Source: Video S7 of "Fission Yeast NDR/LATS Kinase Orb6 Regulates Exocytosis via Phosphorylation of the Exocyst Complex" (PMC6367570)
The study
The authors use a mutant form of the NDR/LATS kinase Orb6 (orb6-as2) that can be switched off with the drug 3-BrB-PP1, and ask what Orb6 does in the growth and division of the rod-shaped yeast Schizosaccharomyces pombe.

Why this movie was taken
To follow two proteins of the exocyst, a complex that docks secretory vesicles at the plasma membrane, in living cells before and after the drug. Both panels show orb6-as2 cells: left, Sec3-3mCherry; right, Sec5-3mCherry. The single fluorescence channel appears in inverted grey, so darker means more tagged protein. The drug is added just after time zero; later frames carry the label "+ 3-BrB-PP1". Frames are maximum projections of 11 planes 0.7 µm apart, one every 10 min for 120 min; some file frames are repeats. No clock or scale bar is visible in the frames supplied. There is no untreated or wild-type panel.

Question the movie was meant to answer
Does the distribution of Sec3 and Sec5 in the cell change after Orb6 is inhibited, and if so, when and where?

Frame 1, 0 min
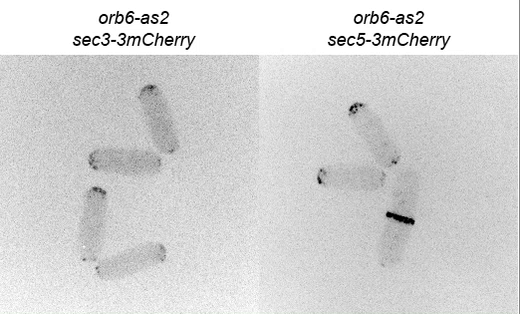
Fission yeast grows as a rod by sending secretory vesicles to its tips during interphase, then redirects them to the middle to build the septum at division. Exocyst, an eight-subunit complex that includes Sec3 and Sec5, tethers these vesicles to the plasma membrane before they fuse, so the tagged subunits mark where membrane and wall enzymes are likely being delivered. In earlier work, Orb6 helped confine the polarity GTPase Cdc42 to the tips, partly by keeping its activator Gef1 off the cell sides. Blocking Orb6-as2 tests whether the kinase also controls where the exocyst sits.

At time zero, before the drug, the exocyst is polarized. All four Sec3 cells and two of the three Sec5 cells carry clusters of small patches at their tips, with only weak diffuse signal between. Most of these cells have one richer end, as expected if one tip is growing more than the other, although growth itself cannot be judged from one frame. The third Sec5 cell is dividing: it has concentrated Sec5 in a dense band across its middle and keeps little at its ends. The projection cannot show whether that band is a ring at the cortex or a filled disc along the septum membrane.

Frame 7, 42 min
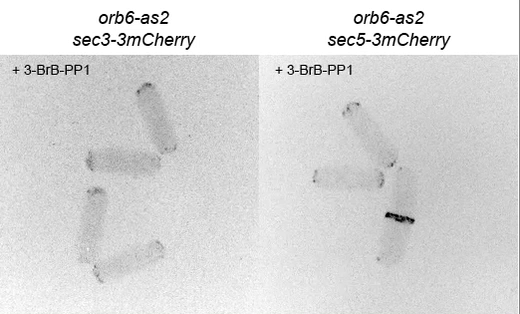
The exocyst thins out at the richest growth sites after the drug but stays confined to tips and septum: neither subunit has clearly spread to the cell sides. The change is early. The file holds one pre-drug image for six frames, so at one image per 10 min this frame falls about 10 min after time zero, not 42.

Both interphase Sec5 cells lose more than half of the dense cluster at their richer tip, while diffuse signal falls by only about a quarter. One gains patches at its opposite tip, becoming more even, and one Sec3 cell likewise shifts toward its formerly poorer end. Bleaching could dim everything but cannot explain these gains. Early Orb6 inhibition may be loosening exocyst anchoring, but competition between tips for Cdc42 occurs in normal cells too, and no untreated control is shown.

The dividing cell keeps Sec5 across its full width, now in a broken, partly double band. In other work, septal exocyst forms a single ring and later a double ring at the rim of the division plane (PMC12578440), so this is probably a ring splitting in two, seen edge-on. Faint patches at its ends may mark early exocyst return.

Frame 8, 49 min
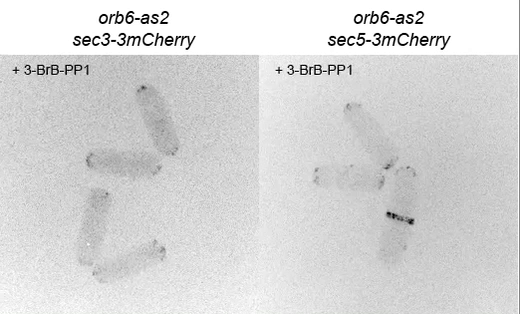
The exocyst is still being redistributed between sites rather than simply lost. In the dividing cell, Sec5 now forms an arc of patches around one old end while the septal band becomes sparser and more broken. This supports early return there, but the other end has lost its tip spot and carries only a weak patch set back on its flank. Delivery is probably starting to turn from septum to tip, as normal cells do late in division, so Orb6 inhibition need not be the cause.

Interphase tips trade exocyst too. The angled Sec5 cell thins at its formerly richer end and gains at the other, and one Sec3 cell does the same, which bleaching cannot explain. Another Sec3 cell shrinks its rich cluster to about one spot.

A single faint Sec5 patch appears on the side of the other interphase cell. It could be the first off-tip exocyst, but one spot in one frame does not establish spreading, and Sec3 shows no clear counterpart.

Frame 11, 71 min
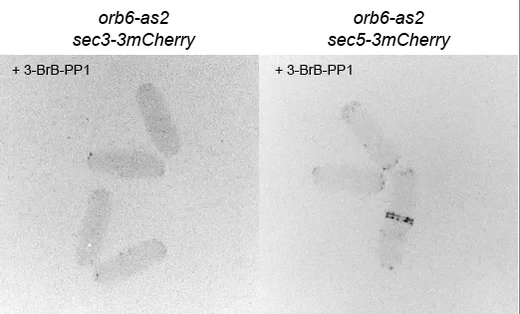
Interphase cells are now losing their stable exocyst caps. The uppermost Sec3 cell clears both tips, and the others keep at most a few spots; most of this loss is complete by about 30 min after time zero (labelled 56 min). The horizontal Sec3 cell trades its tip cap for a flank spot, then spots at the opposite tip, and finally a pair back at the original end. In untreated cells, exocyst at the tips exchanges within seconds (PMC3386988), so bleaching should dim tip and cytoplasm together. Here caps vanish while diffuse Sec3 barely changes, unless that diffuse signal is partly autofluorescence. The exocyst is probably detaching and re-forming only briefly.

Off-tip exocyst is now better supported: the angled Sec5 cell holds a side patch that strengthens, then fades, and one daughter in the dividing cell gains a flank patch near the septum. The earlier side patch in the horizontal Sec5 cell did not last, however, and similar faint specks lie outside cells. Sec5 still marks most tips.

Septal Sec5 holds nearly steady, now clearly two parallel rows, probably one rim ring per daughter, and the cell gains a spot at its poorer old end. In other work, the septation network suppresses Orb6 (PMC3224761), so septal exocyst may not need it.

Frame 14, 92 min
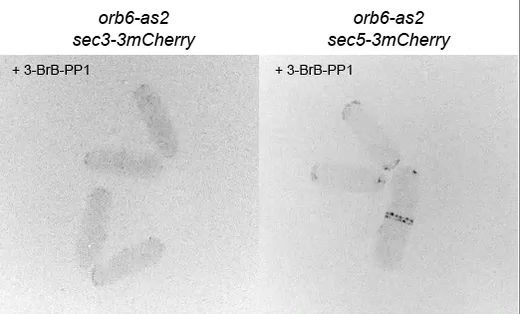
The exocyst still finds the tips after the drug, but assembles there unevenly and, for Sec3, only briefly. About 70 min after time zero (labelled 85 min), two Sec3 cells rebuild spots at their tips, then lose most of them 10 min later, leaving largely diffuse Sec3. Sec3 has therefore not simply bleached away; its membrane anchoring is probably unstable.

Sec5 keeps more continuous tip patches. The angled cell rebuilds an arc around one tip and keeps patches at the other, while its side patch disappears. Most re-formation in interphase cells is at the ends. One daughter of the dividing cell is an exception: faint Sec5 patches stay on its flank near the septum for two more time points, about 30 min in all, then fade. In the same cell, Sec5 at one old end collapses from scattered patches into one off-centre spot, while the other end briefly forms a small cap and then loses it.

Septal Sec5 stays in two rows, weaker and more beaded, and the daughters remain joined. Exocyst there may be delivering the wall-digesting enzymes needed for separation. Orb6 mutants are known to delay separation (PMC5011436), but without a control a delay cannot be claimed here.

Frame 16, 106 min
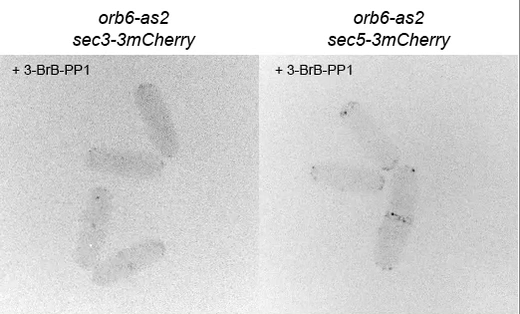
The dividing cell is now withdrawing exocyst from its septum. The two Sec5 rows thin from one side first, and by the end of this interval, about 100 min after time zero, only one strong spot and a few weak ones remain. Meanwhile, small Sec5 patches appear at the old end that was bare at the previous note and persist over two time points, while the other old end keeps its off-centre spot. Bleaching may contribute to the dimming but cannot create new patches, so delivery is probably shifting from septum to tips, as it normally does late in division. The daughters still look joined.

Interphase Sec5 stays at both tips, but its arcs break into fewer, uneven patches that change from one time point to the next. Sec3 remains almost wholly diffuse. One cell forms a strong spot near a tip that is much fainter 10 min later, though similar specks lie outside cells. This does not show that Sec3 depends more on Orb6: against its own start, tip signal has fallen by roughly three quarters for both subunits, and Sec3 began dimmer, so its remnants are harder to see. If they do differ, Exo70 could be holding Sec5, because in other work Sec5 reaches growth sites without Sec3 (PMC3386988).

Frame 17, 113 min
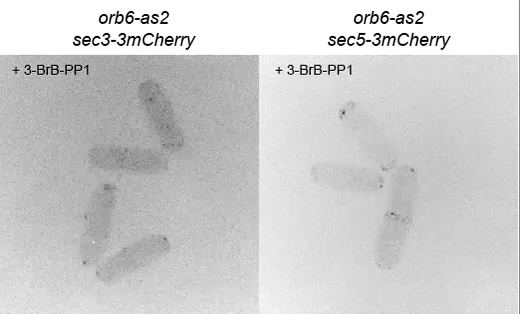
Sec3 can still assemble at a tip about 110 min after time zero, so its loss from the cortex is not permanent. The upright Sec3 cell, which had a spot set back from one end at the previous time point, now has a compact cluster right at that end and a spot at the other. The lowest Sec3 cell gains a tip spot. The horizontal cell loses its faint tip spots, and the uppermost carries scattered specks, with a weak row near one end. The darker Sec3 cells are not evidence of more protein, because the background darkened too. This fits unstable anchoring better than steady loss, and softens my last claim that Sec3 had become almost wholly diffuse.

The upright cell also has a flank patch, possibly off-tip exocyst, but one time point cannot establish that.

Sec5 remains at tips but lopsided: the horizontal cell loses its spots at one end and keeps a pair at one corner of the other. In the dividing cell, septal Sec5 persists as a weak, beaded remnant and the daughters still look joined, so withdrawal from the septum is incomplete.

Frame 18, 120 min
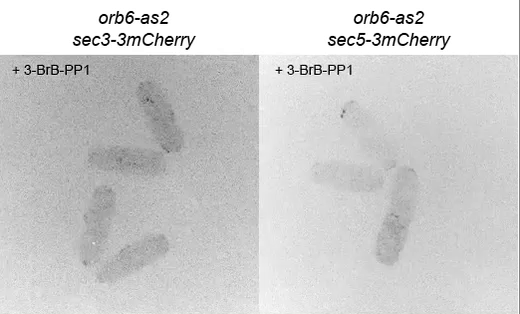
Exocyst is lost from most remaining sites, now including Sec5 at tips. The horizontal Sec5 cell loses its corner pair and has almost no cortical signal; the angled cell keeps two strong spots beside one tip, while its other end fades. Most Sec3 patches from 10 min earlier were again brief: the upright cell loses its tip cluster and flank patch, so that patch was not lasting off-tip exocyst, and the lowest cell loses its tip spot. The upright cell does keep a weak spot at its other end, and the uppermost cell still forms a few spots near its ends.

In the dividing cell, septal Sec5 shrinks to weak remnants. One daughter abruptly becomes about half again as dark, mottled and slightly shorter, while its sister barely changes, suggesting that the septum now separates their cytoplasms. Sec5 released from the septum is far too little to account for this, because the septal signal was already nearly gone. The darkening may instead be autofluorescence from a stressed or dying cell, perhaps damaged during separation; one time point cannot decide.

Over two hours, caps of both subunits become sparse and unstable. Off-tip patches appear, but the longest-lasting, on a daughter's flank, is gone within about 40 min. Without untreated cells, bleaching's contribution remains unknown.

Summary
Fission yeast uses exocyst to tether secretory vesicles where it needs membrane and wall: tips in interphase, the septum at division. Times here count one distinct image per 10 min, because the file repeats the pre-drug image and its labels run late (42 min is about 10 min). Before the drug, most cells held Sec3 or Sec5 in tip caps, usually with one richer end, and one dividing cell had a dense Sec5 band across its middle. By 10–20 min the richer caps had thinned and some opposite tips had gained patches. By 30–40 min most Sec3 caps were gone, leaving brief tip spots (for example at 70, 90 and 110 min). Sec5 kept uneven tip patches until about 110 min and was nearly gone from one interphase cell at 120 min. The dividing cell's Sec5 split into two rows, held fairly steady from 20 to 60 min, then faded to remnants by 110 min, while patches came and went at its old ends. One daughter darkened at 120 min. Together, this suggests that exocyst still finds its normal sites but is held there less firmly, though bleaching may add to the loss.

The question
Partly answered. Both subunits change distribution after the drug: tip caps thin within about 10 min, Sec3 is mostly diffuse by 30–40 min, and tip signal of both falls by roughly three quarters by 100 min. Septal Sec5 goes from a solid band to two rows to remnants, which may be normal progress through division. Neither subunit spreads lastingly along the cell sides; off-tip patches are few, and the longest, on one daughter's flank, lasts about 30 min. Patches gained at other tips, and diffuse Sec3 persisting as caps vanish, argue against bleaching alone. The movie cannot show that Orb6 inhibition is the cause, because it has no untreated or drug-treated wild-type cells, and it follows only seven cells.

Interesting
1. Septal Sec5 lasts from 0 to about 110 min and the daughters never visibly part. Delivery of wall-digesting enzymes may be impaired, or their production: Orb6 mutants delay separation through the RNA-binding protein Sts5 (PMC5011436). Low to moderate confidence, from one cell with no control. Test: time separation with and without drug, with and without Sts5, and follow tagged Eng1 or Agn1.

2. Sec5 keeps more visible tip patches than Sec3, although they belong to one complex. Sec3's dimmer signal might simply vanish first, since both fall by similar fractions. Or Exo70, which can position the exocyst without Sec3 (PMC3386988), might hold Sec5. Low confidence. Test: tag both subunits in one cell, measure turnover by photobleaching recovery, and examine Sec3 phosphorylation-site mutants with and without Exo70.

3. The interphase cells that can be measured lengthen by only about 5% in two hours, mostly in the first 30–40 min. In a companion movie, a drug-treated wild-type cell lengthens by about a third while an orb6-as2 cell barely grows, though active Cdc42 stays at its tips. So the drug alone does not stop growth, and exocyst loss could limit delivery downstream of Cdc42. Moderate confidence that growth stops, low for the mechanism. Test: image exocyst, Cdc42 activity and length in the same cells, with drug-treated wild type alongside.

